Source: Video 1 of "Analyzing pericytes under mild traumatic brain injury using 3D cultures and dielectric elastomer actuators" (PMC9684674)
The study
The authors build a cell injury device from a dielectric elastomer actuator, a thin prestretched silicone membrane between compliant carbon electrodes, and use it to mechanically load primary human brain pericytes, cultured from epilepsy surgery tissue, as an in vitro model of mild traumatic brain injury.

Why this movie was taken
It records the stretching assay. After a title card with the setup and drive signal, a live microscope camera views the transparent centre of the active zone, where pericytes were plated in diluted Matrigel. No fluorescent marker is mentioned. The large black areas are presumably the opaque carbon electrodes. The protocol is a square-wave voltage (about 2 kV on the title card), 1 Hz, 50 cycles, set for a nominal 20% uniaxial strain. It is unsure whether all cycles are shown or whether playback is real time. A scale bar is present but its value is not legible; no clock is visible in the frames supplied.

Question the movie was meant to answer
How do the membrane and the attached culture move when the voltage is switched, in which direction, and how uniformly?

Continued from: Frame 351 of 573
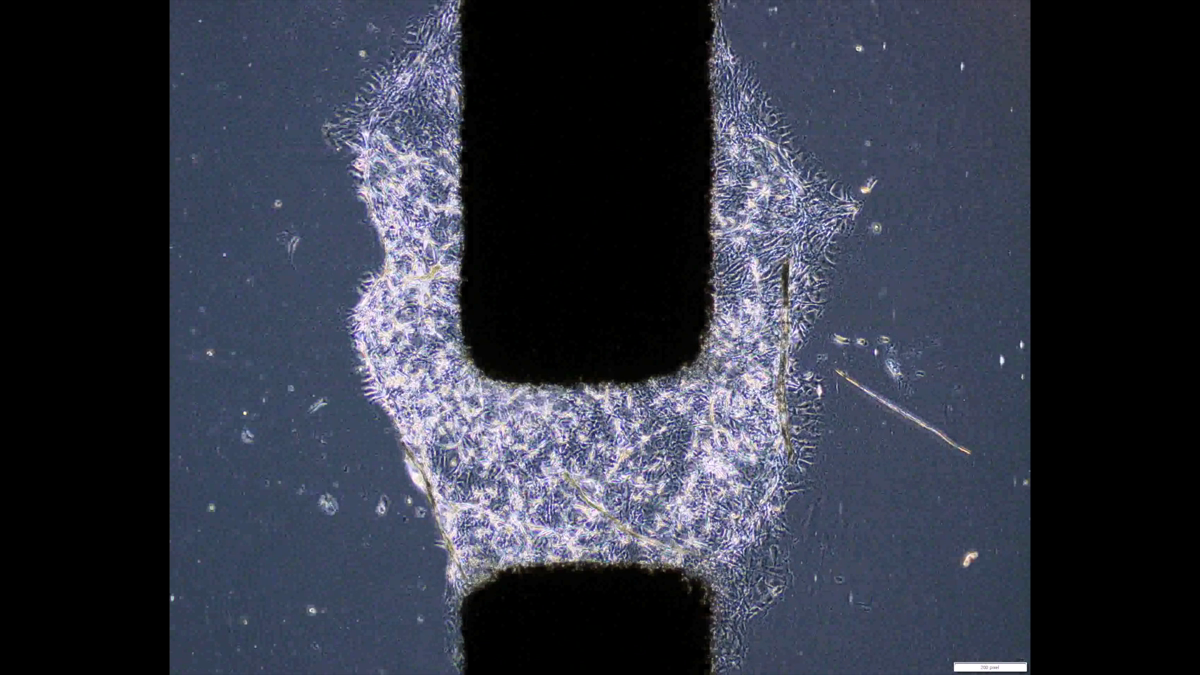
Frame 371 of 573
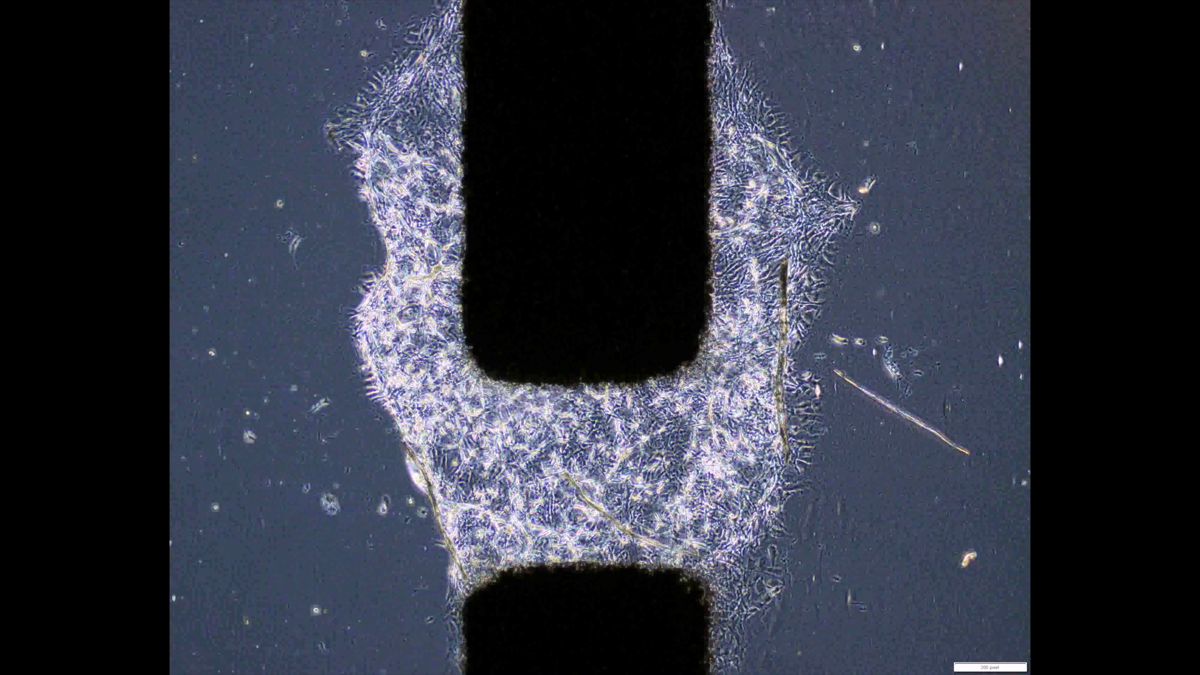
The gap pericytes go through an eighth stretch and release, and the loading switch itself is caught. They lie relaxed through frame 358. At 361, flank cells, the patch margin and fibres on bare silicone appear doubled, while cells near the midline stay sharper, as expected if displacement grows with distance from the midline. Two overlapping positions, rather than an even smear, suggest that the membrane jumped between them within one exposure, though frame blending could look similar. If a cycle of about 20 frames lasts one second, the jump may take 50 ms or less, raising my earlier lower bound on strain rate to perhaps 4 per second, probably still below many impact estimates.

The electrodes are about 20% wider at 364, creep slightly by 368, and have recoiled by 371. The silicone therefore still resets, but the margin opposite the loose bare-membrane fibre does not: its cells now rest about a sixth of a stroke inward relative to bare silicone, and some outward-pointing spindles there look shorter or lost. Near that edge cells travel about a quarter less than their mirror-image neighbours. The culture is probably sliding or peeling there, while the fibre side keeps its full motion.

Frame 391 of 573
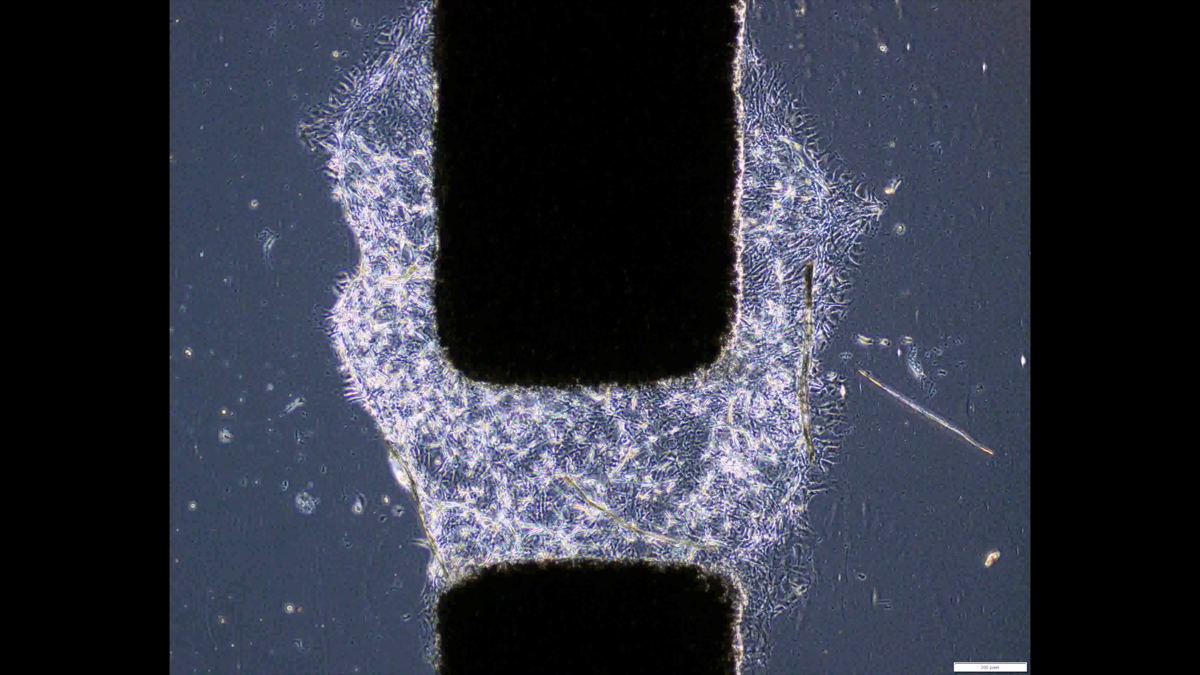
The gap pericytes rest, then take a ninth stretch and remain loaded. They stay near the midline through frame 381, are pulled outward by 384 and held to 391. The electrodes again end about 21% wider and the gap 2–3% shorter, so the membrane shows no fatigue, but the culture's coupling to it does. The half of the gap opposite the loose bare-membrane fibre now receives about 12% strain, against 18–19% on the fibre side.

A fibre lying obliquely in the gap tilts about 5° toward the stretch axis and lengthens modestly, while one on bare silicone simply moves outward with its length and angle unchanged. Oblique pericytes in the gap are therefore probably rotated as well as stretched, adding shear to their actin and adhesions. This is passive: in other cell types, cyclic stretch causes active realignment away from the stretch axis, but over tens of minutes to hours.

The bright rim along one loaded electrode edge is more likely light bent by the deformed membrane than cells rounding up. The network stays continuous, but its opposite margin rests about a sixth of a stroke inward of where it began.

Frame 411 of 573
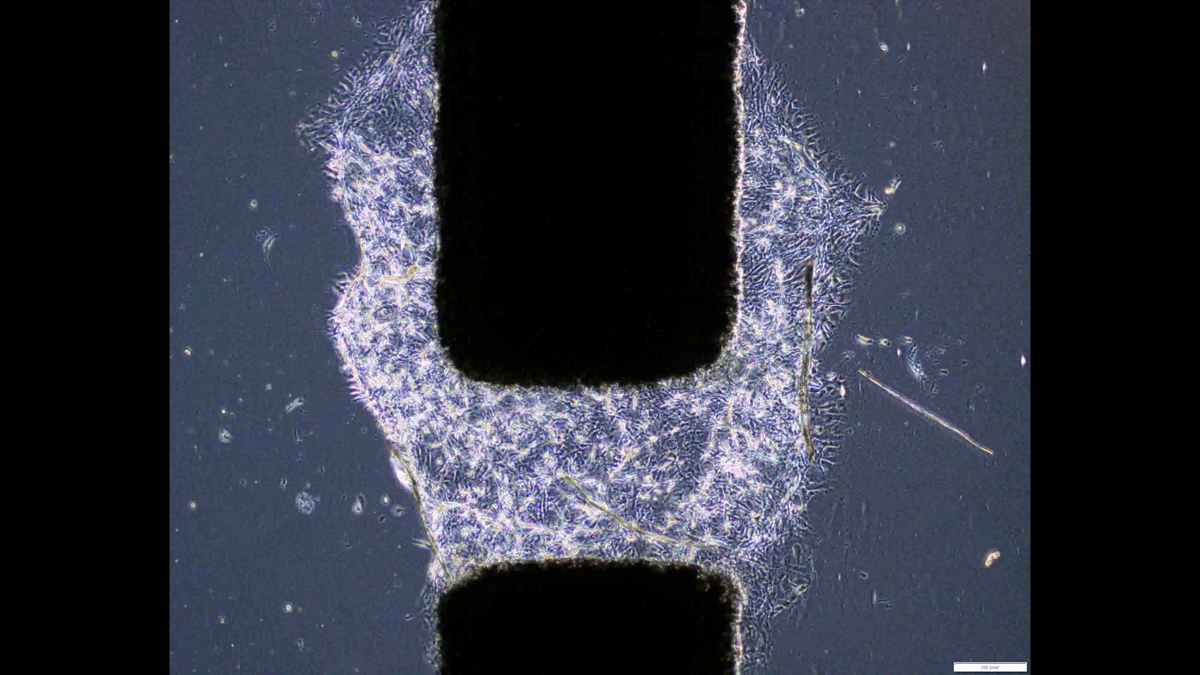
The pericytes in the gap recoil, rest briefly and take a tenth stretch, still loaded at the end of the interval. They are back near the midline at 394 and 398, pulled outward again by 401, and held through 411 with only slight further creep. The electrodes again end about a fifth wider than at rest.

Frames 391 and 411 both fall late in a hold. On the side of the loose bare-membrane fibre, clumps and margin cells occupy nearly the same loaded positions, so attachment there holds. On the opposite side, margin and nearby gap cells reach less far out than a cycle earlier, although the bare silicone beside them goes as far, and they travel only about 70% of the distance covered by their mirror-image neighbours. Adhesions or gel are therefore slipping there under tension. The bright electrode rim fades on release and returns with load, supporting bent light over cells rounding up.

Where cells stay attached, the stiffer silicone hides any softening of the pericytes. In bladder smooth muscle cells, one 10% transient stretch lowers actin and stiffness by about half, with recovery taking about five minutes (PMC2917357). If pericytes do likewise, repeats this close together leave little time for recovery.

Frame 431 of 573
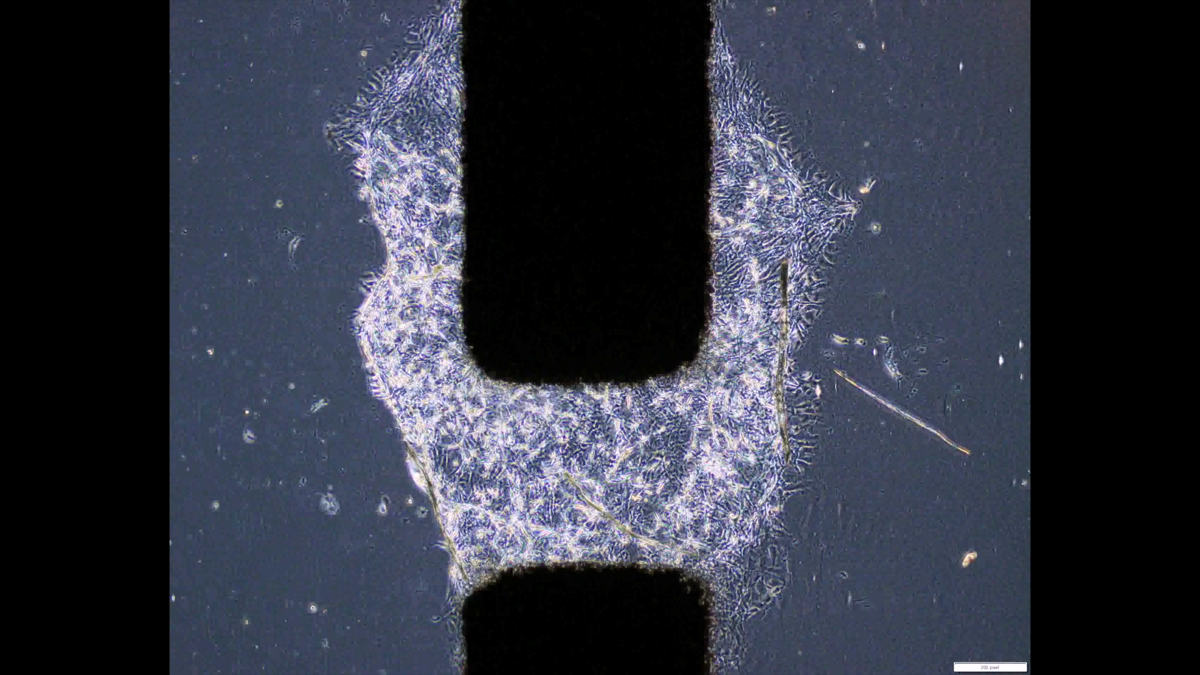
The gap pericytes recoil, rest and go through an eleventh stretch and release. They are near the midline from frames 414 to 421, pulled outward at 424 and 428, and back by 431, with the electrodes again widening by about a fifth. On the side of the loose bare-membrane fibre, clumps and spindle cells return to the same places.

The opposite margin is changing visibly. Spindles that pointed outward there now lie shorter or folded against the edge, which rests about a quarter of a stroke inward relative to bare silicone. The gap cells behind it receive about 11% strain, against 18% on the fibre side. Sliding or peeling of the gel sheet probably draws the protrusions in. A purely slack sheet need not sit inward at rest, so tension already stored in the cells or gel may be pulling it.

On the fibre-side flank, the patch margin and bare silicone shift almost as far as the electrode edge, so those cells are still mainly carried along.

The preceding hold spanned at least 10 frames, this one fewer. That unevenness could come from dropped video frames or the drive, and makes my strain-rate estimates more approximate. Nothing suggests the pericytes cause it.

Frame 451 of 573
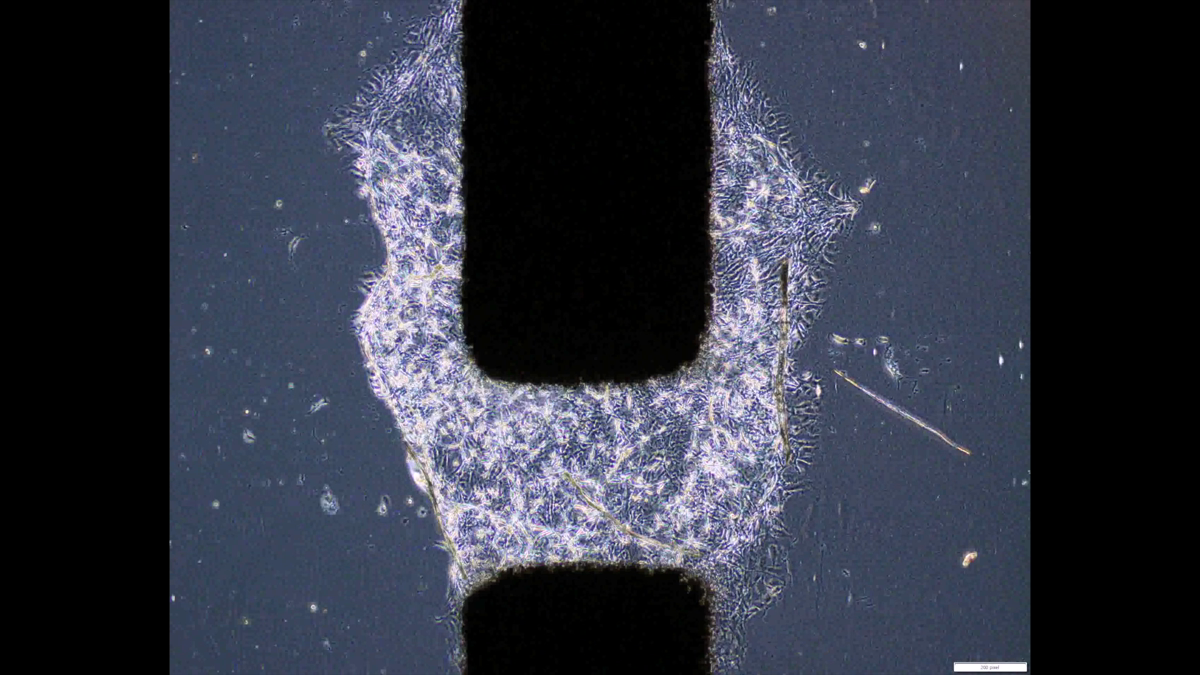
The gap pericytes rest, then take a twelfth stretch and are released. They stay near the midline through frame 441, are pulled outward by 444, held through 448 and back by 451. The electrodes widen by roughly 21%, with both sides moving outward about equally, so the drive and the silicone remain symmetric.

Beside the electrode on the side of the loose bare-membrane fibre, clumps move outward with its edge and keep almost the same spacing from it, which supports flank cells there being mainly carried along. The load must therefore fall off steeply near the electrode corners. A pericyte straddling that boundary probably has one end stretched more than the other, giving its adhesions and actin uneven tension.

The culture is less symmetric than the membrane. Margin spindles on the fibre side still point outward, but along the opposite edge they are largely folded in or gone, the outline is smoother, and cells near it travel only about two thirds as far as their mirror-image neighbours. Because this builds up over repeated loads while bare silicone keeps its stroke, progressive sliding or peeling is more likely than a sudden contraction. Membrane damage within cells would not show here.

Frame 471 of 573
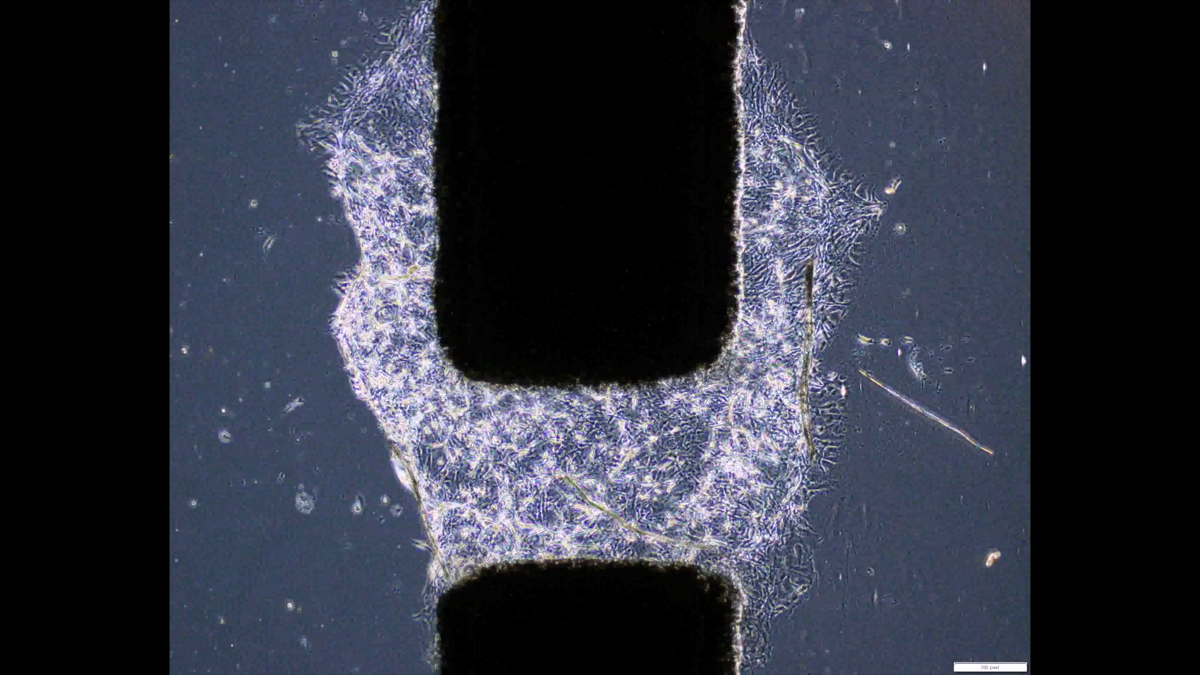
The gap pericytes rest through frame 458, then take a thirteenth stretch and remain loaded at 471. Most of the pull has arrived by 461, with little further movement. The electrodes end about 22% wider and the gap 2–3% shorter, so the silicone shows no fatigue, whereas the culture does: gap strain is about 19% on the side of the loose bare-membrane fibre and only 10–11% on the other.

The oblique fibre in the gap gives a rough measure of how orientation changes the load. Points along it separate by about 8% and it rotates about 4–5° toward the stretch axis. A line at that angle that followed the membrane fully should lengthen by nearer 13%, so either the fibre resists stretch or its surroundings slip. A firmly attached spindle pericyte lying the same way would also be lengthened less than one along the axis, with added shear, and cells across the axis should be slightly shortened. The nominal strain is therefore a dose to the membrane, not to every cell.

The fibre on bare silicone again shifts without lengthening. The network stays continuous, but its opposite margin remains drawn in by more than a quarter of a stroke.

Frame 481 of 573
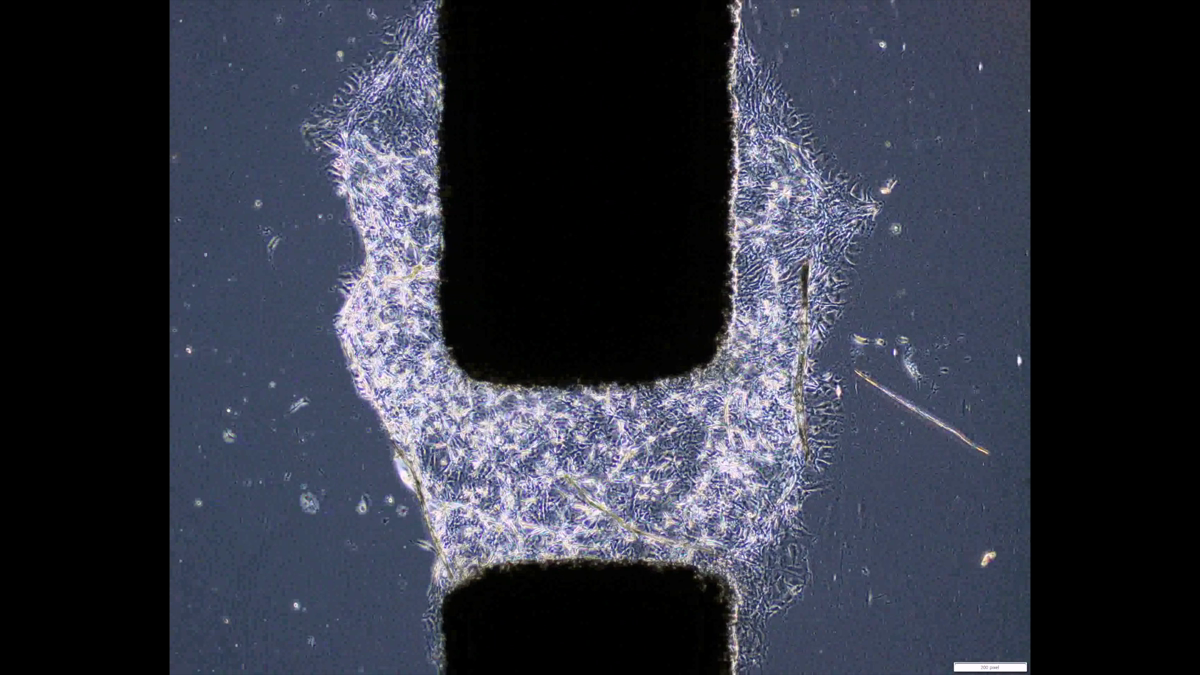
The gap pericytes recoil, rest and are caught soon after the onset of a fourteenth stretch. They are back near the midline by 473 and stay there through 479, with no detectable tail, so the silicone has settled before the next load. By 481 the electrodes are already about 18% wider than at rest, against about 21–22% late in the previous hold at 471.

Most of the load therefore arrives as a step within about two frames, and creep or slower charging of the resistive carbon would supply the rest. In other cells, many actin crosslinkers unbind over roughly a second, so the step probably strains a still-connected actin network, leaving it little time to remodel.

On the side of the loose bare-membrane fibre, margin cells and the fibre differ in position between the two loaded views by nearly as much as the electrode edge, so flank cells there are mainly carried during slow widening too. Across the gap the opposite margin still rests well inward, without outward spindles, so this load begins with attachment already loosened on one side.

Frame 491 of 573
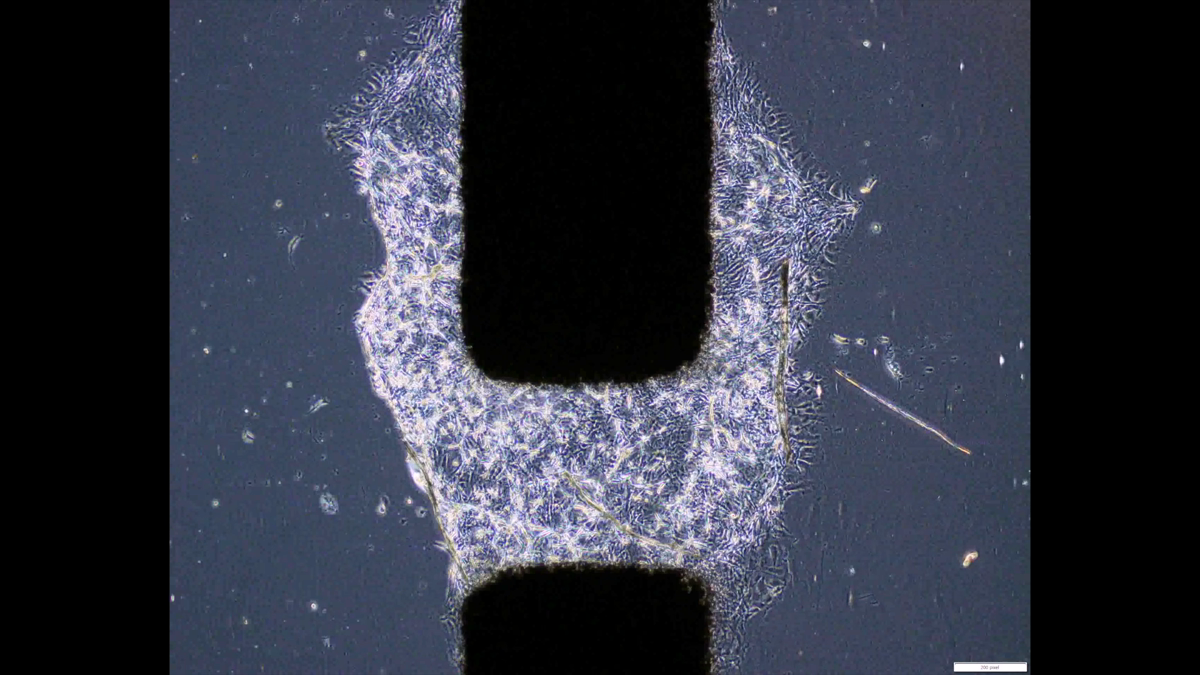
The gap pericytes complete their fourteenth stretch and are released, so unloading arrives as abruptly as loading. The electrodes widen slightly beyond their 481 position until about 484–487, reaching roughly 21%, then hardly move through 489. The slow phase therefore fades early, and firmly attached cells spend the rest of the hold at nearly constant length. By 491 they have sprung back toward the midline, within about two frames.

Such fast release is a distinct mechanical event. In other adherent cells, rapid shortening can buckle stress fibres once it exceeds their built-in tension. Cells on the side of the loose bare-membrane fibre are only returned to about their resting length after a brief hold, so widespread buckling seems unlikely unless actin lengthened during the hold, and this contrast cannot resolve it. In the opposite half, cells are stretched much less but already rest drawn inward, so any shortening there is of a different kind.

The oblique gap fibre tilts back, while the bare-membrane fibre shifts inward with its length unchanged. The sheet shows no tear, but cells near the opposite margin cover only about two thirds of their mirror-image neighbours' distance, so that part no longer follows the silicone fully.

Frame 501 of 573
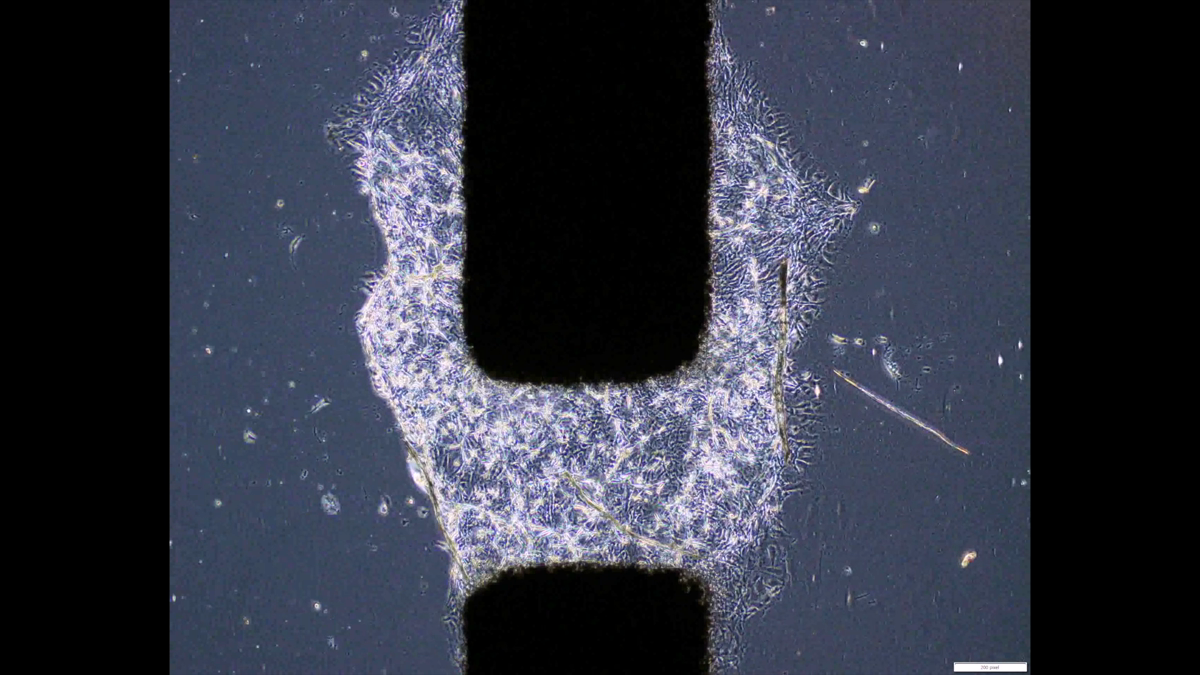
The gap pericytes spend this whole interval unloaded, the rest phase between the fourteenth stretch and the next. The fast recoil was almost finished at 491. By 493–494 the electrodes have narrowed by about another 1%, and they then barely move through 501. The fibre on bare silicone shifts inward slightly too, so this last settling probably belongs to the membrane's viscoelastic tail and not to pericyte contraction.

Once the silicone is still, any shape change made by the cells themselves should stand out best. Yet even the margin opposite the loose bare-membrane fibre, now resting nearly a third of a stroke inward, moves no more than the silicone beside it. Its displacement must therefore accrue mainly while the membrane is being loaded and released, which favours mechanical slipping or peeling over continuous active retraction.

The pause resets the membrane, but not necessarily the cells. In other cell types, calcium-triggered resealing of torn plasma membrane takes seconds or longer. If stretching had opened such tears here, which this contrast cannot show, the next load would probably arrive before repair was complete.

